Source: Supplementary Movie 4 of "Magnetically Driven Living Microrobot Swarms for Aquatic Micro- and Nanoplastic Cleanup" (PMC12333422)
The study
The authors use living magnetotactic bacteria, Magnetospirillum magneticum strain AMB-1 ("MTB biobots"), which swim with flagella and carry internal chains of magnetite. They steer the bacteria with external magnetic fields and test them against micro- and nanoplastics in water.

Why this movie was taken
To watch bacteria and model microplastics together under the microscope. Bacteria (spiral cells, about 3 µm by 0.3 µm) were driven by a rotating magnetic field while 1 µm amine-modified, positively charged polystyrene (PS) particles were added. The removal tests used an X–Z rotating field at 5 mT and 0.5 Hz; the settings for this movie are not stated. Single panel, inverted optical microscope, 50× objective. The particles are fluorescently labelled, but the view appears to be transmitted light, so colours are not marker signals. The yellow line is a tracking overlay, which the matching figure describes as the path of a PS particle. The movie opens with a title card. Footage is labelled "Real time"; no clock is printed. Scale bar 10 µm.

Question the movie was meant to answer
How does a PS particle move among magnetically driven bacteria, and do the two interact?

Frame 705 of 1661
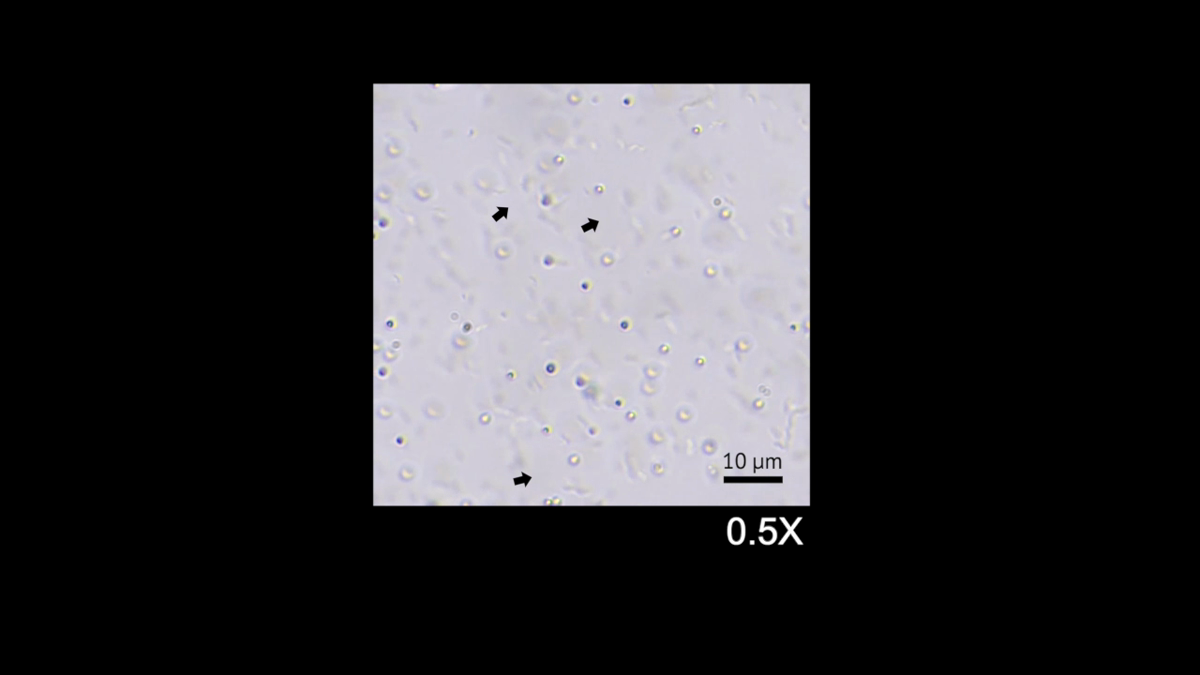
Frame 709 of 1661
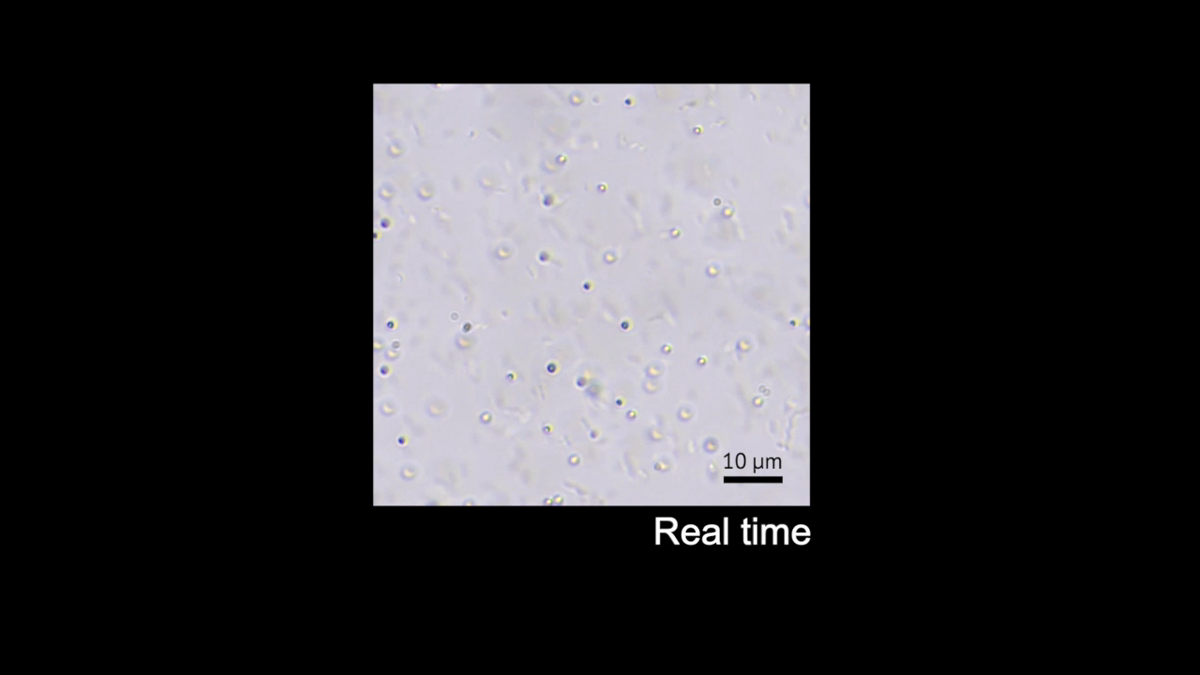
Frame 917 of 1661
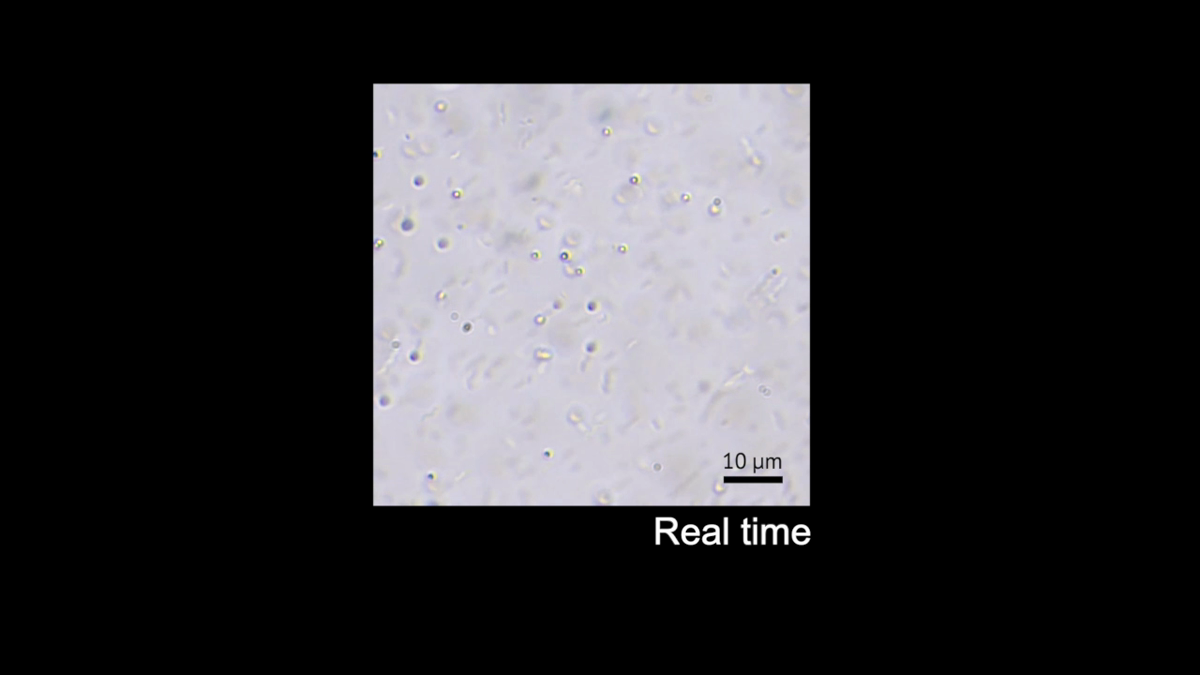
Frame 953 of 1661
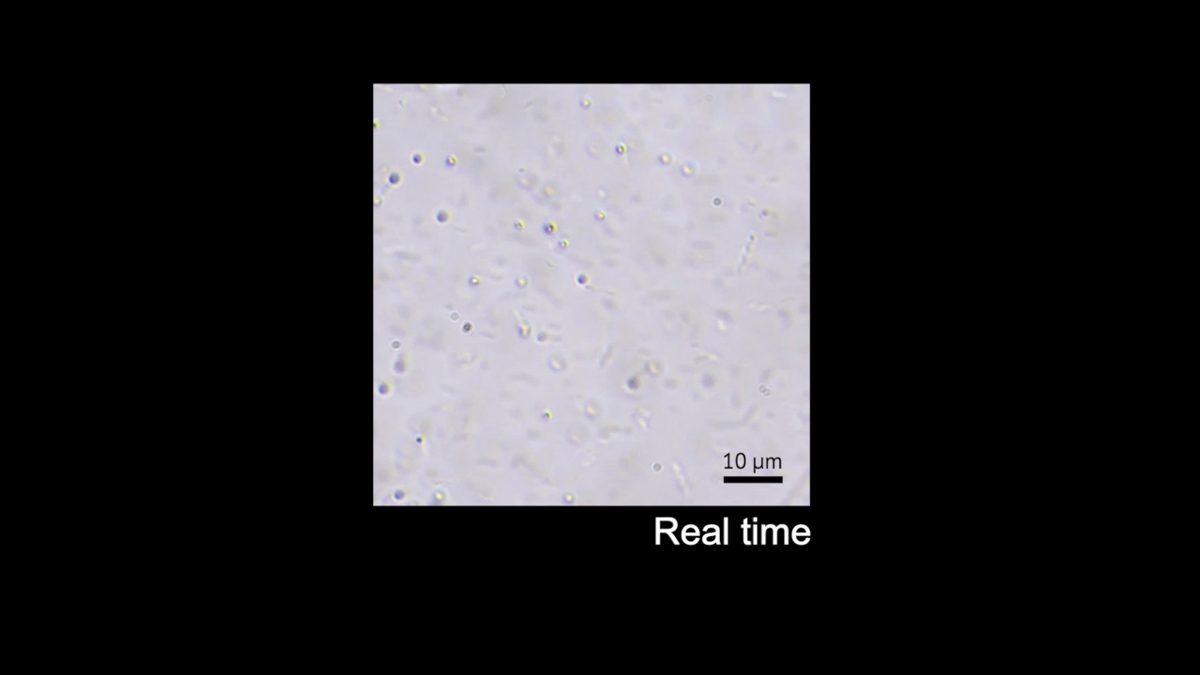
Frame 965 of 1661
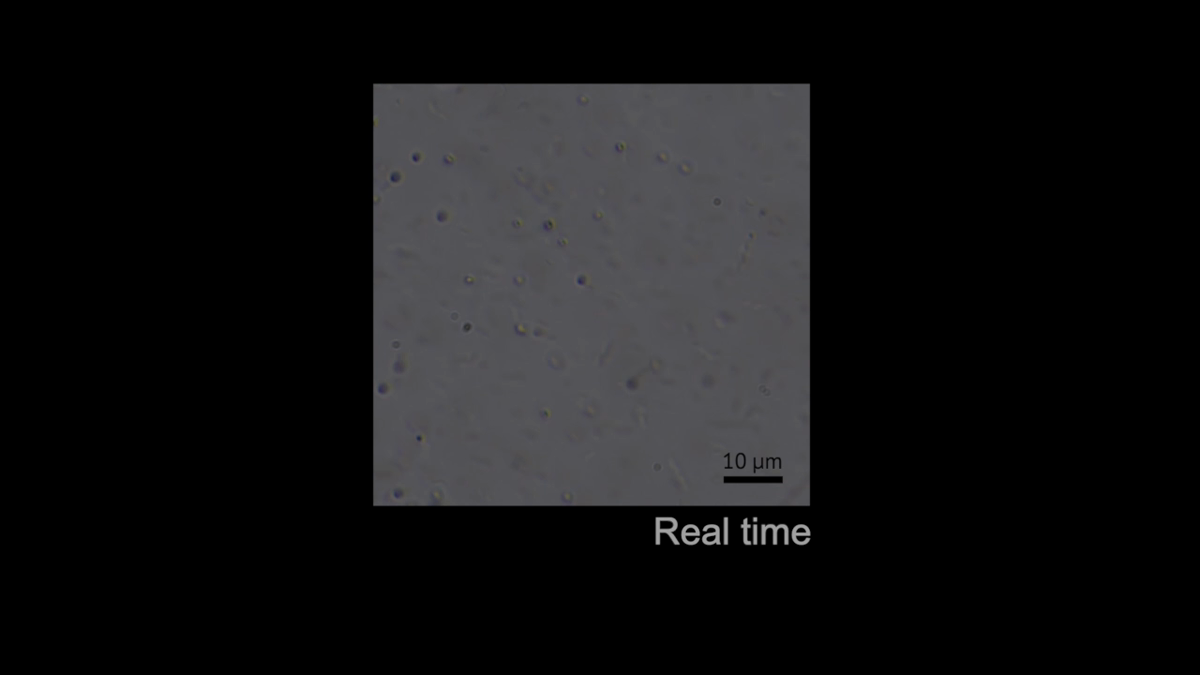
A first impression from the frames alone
Cell carries its bead at the leading pole through more than three turns. Seen: the cell stays end-on and trails the bead as it swings, so the bead sits in front. Known from other work cited in the notes: AMB-1 swims with a lagging flagellum that pushes and a leading one that rotates around the cell body. Inference: the bead may bind the pole or be caught by the leading flagellum, rather than stick anywhere on a negatively charged envelope. Pole preference would not be predicted by simple charge attraction. A sideways bead may be harder to recognise, so selection bias is possible.

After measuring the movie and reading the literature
Bead sticks to cell's end and swings round
A plastic bead stays at the tip of a spiral magnetic bacterium for more than three turns, and the bead moves ahead of the cell in one of the two pairs measured but not in the other, so a preference for the front end is not shown.

Pole preference cannot be tested here: these movies allow no blind count, and contain no cells without flagella and no beads of another charge. What can be tested is whether a bead stays at a cell's end and whether it goes in front.

It stays at the end in 2 of 2 pairs measured. In the finding's pair a spiral cell is joined by one tip to the dark bead from 751 to 949 and makes 3.4 clockwise turns; a search without hand-read angles finds the same 57-frame turn. The authors' tracked bead does the same for 3.9 turns. Clean free beads and a stuck speck do not circle. Three further end-on candidates were chosen by eye; one turns and two do not.

It goes in front in 1 of 2. A bead on the end of a rod turned about its middle moves sideways even if nothing swims, so I split its velocity along and across the cell. In the finding's pair the bead-first part is about 0.4-0.5 of the sideways part in the first two turns, is uncertain in the third, and dominates in 916-949, where the bead clearly leads at about 15 um/s. That last part goes against a pure swinging account. In the tracked pair the along part is -1.1 um/s with an interval including zero, and late in the track the cell goes first. Speeds assume 30 fps; the figure's clock suggests up to about 44, but the ratios do not depend on this.

Seen, then: lasting end contact, co-rotation, and propulsion that differs between pairs. Inferred: magnetic turning about mid-cell plus variable swimming. Untested: why the end is chosen. Flagella are not resolved and the main pair's capture was not seen, so leading-pole binding or flagellar catching is neither shown nor excluded. Sideways beads are hard to recognise, so selection may matter.

The source text, where read, explains capture by collision and attraction without mentioning the pole, while its Fig 3d SEM and inset show beads at one cell end. In E. coli, polar attachment to beads, and its increase in cells with flagella, was counted against a non-flagellated control, and collision was proposed as part of the cause (PMC6023875). What remains new is small: two AMB-1 pairs in a rotating field show the same end-on carriage.

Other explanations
1. Preferential binding at the leading pole, or catching by the leading flagellum (first reader). About 10%. FOR: bead-first in the main pair, strongly at the end. AGAINST: not in the tracked pair, cell-first late. Flagella are not resolved; untested.
2. Chance attachment anywhere, with end-on pairs easier to recognise. About 25% as the whole account, likely contributes. No blind count possible.
3. Bead-first motion in the main pair is an angle-reading error. About 10%: needs about -20 deg bias in the first half and cannot explain 916-949.
4. No bond, only flow or neighbours. Under 5%: contact lasts over three turns and clean free beads do not circle.
5. Optical ghost taken for a tail: rejected for the main pair, whose tail is helical and turns; possible for P3 and P4/P7.

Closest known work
Nearest: PMC6023875 (opened, keyword passages). Biotin-displaying E. coli with 2.2 um PMMA beads: polar attachment preferred, 786 motile and 1115 non-flagellated cells, stronger with flagella, ascribed partly to head-on collisions; still polar without flagella; push or pull scored. Same: small bead at a pole. Differs: species, specific binding, no rotating field. Left as new: only that end-on carriage is also seen in AMB-1 under a rotating field, in two pairs.
PMC9999208 (opened, keyword passages): MSR-1 clicked to 10 um beads, various configurations, no response to a 3 mT rotating field. Differs: large bead, covalent link.
PMC9365388 (opened, keyword passages): magnetotactic spirilla with one flagellum per pole, swimmer type unclear; cites Murat 2015, which the open search did not return.
Memory only: oriented adhesion of E. coli to polystyrene (2003), searched and not found.

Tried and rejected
First automatic angle tracker locked on the black border. Tracks of P2 were lost in crowding, so it has no speed. A blind count of end-on against sideways beads was not made: most cells are out of focus and sideways contact cannot be told from overlap. Tracked-pair angles were read every 6 frames by eye and checked with an automatic phase (about 4 deg apart). My first reading, that the bead is mostly just swung, failed in 916-949 and was narrowed. Frame rate could not be fixed.

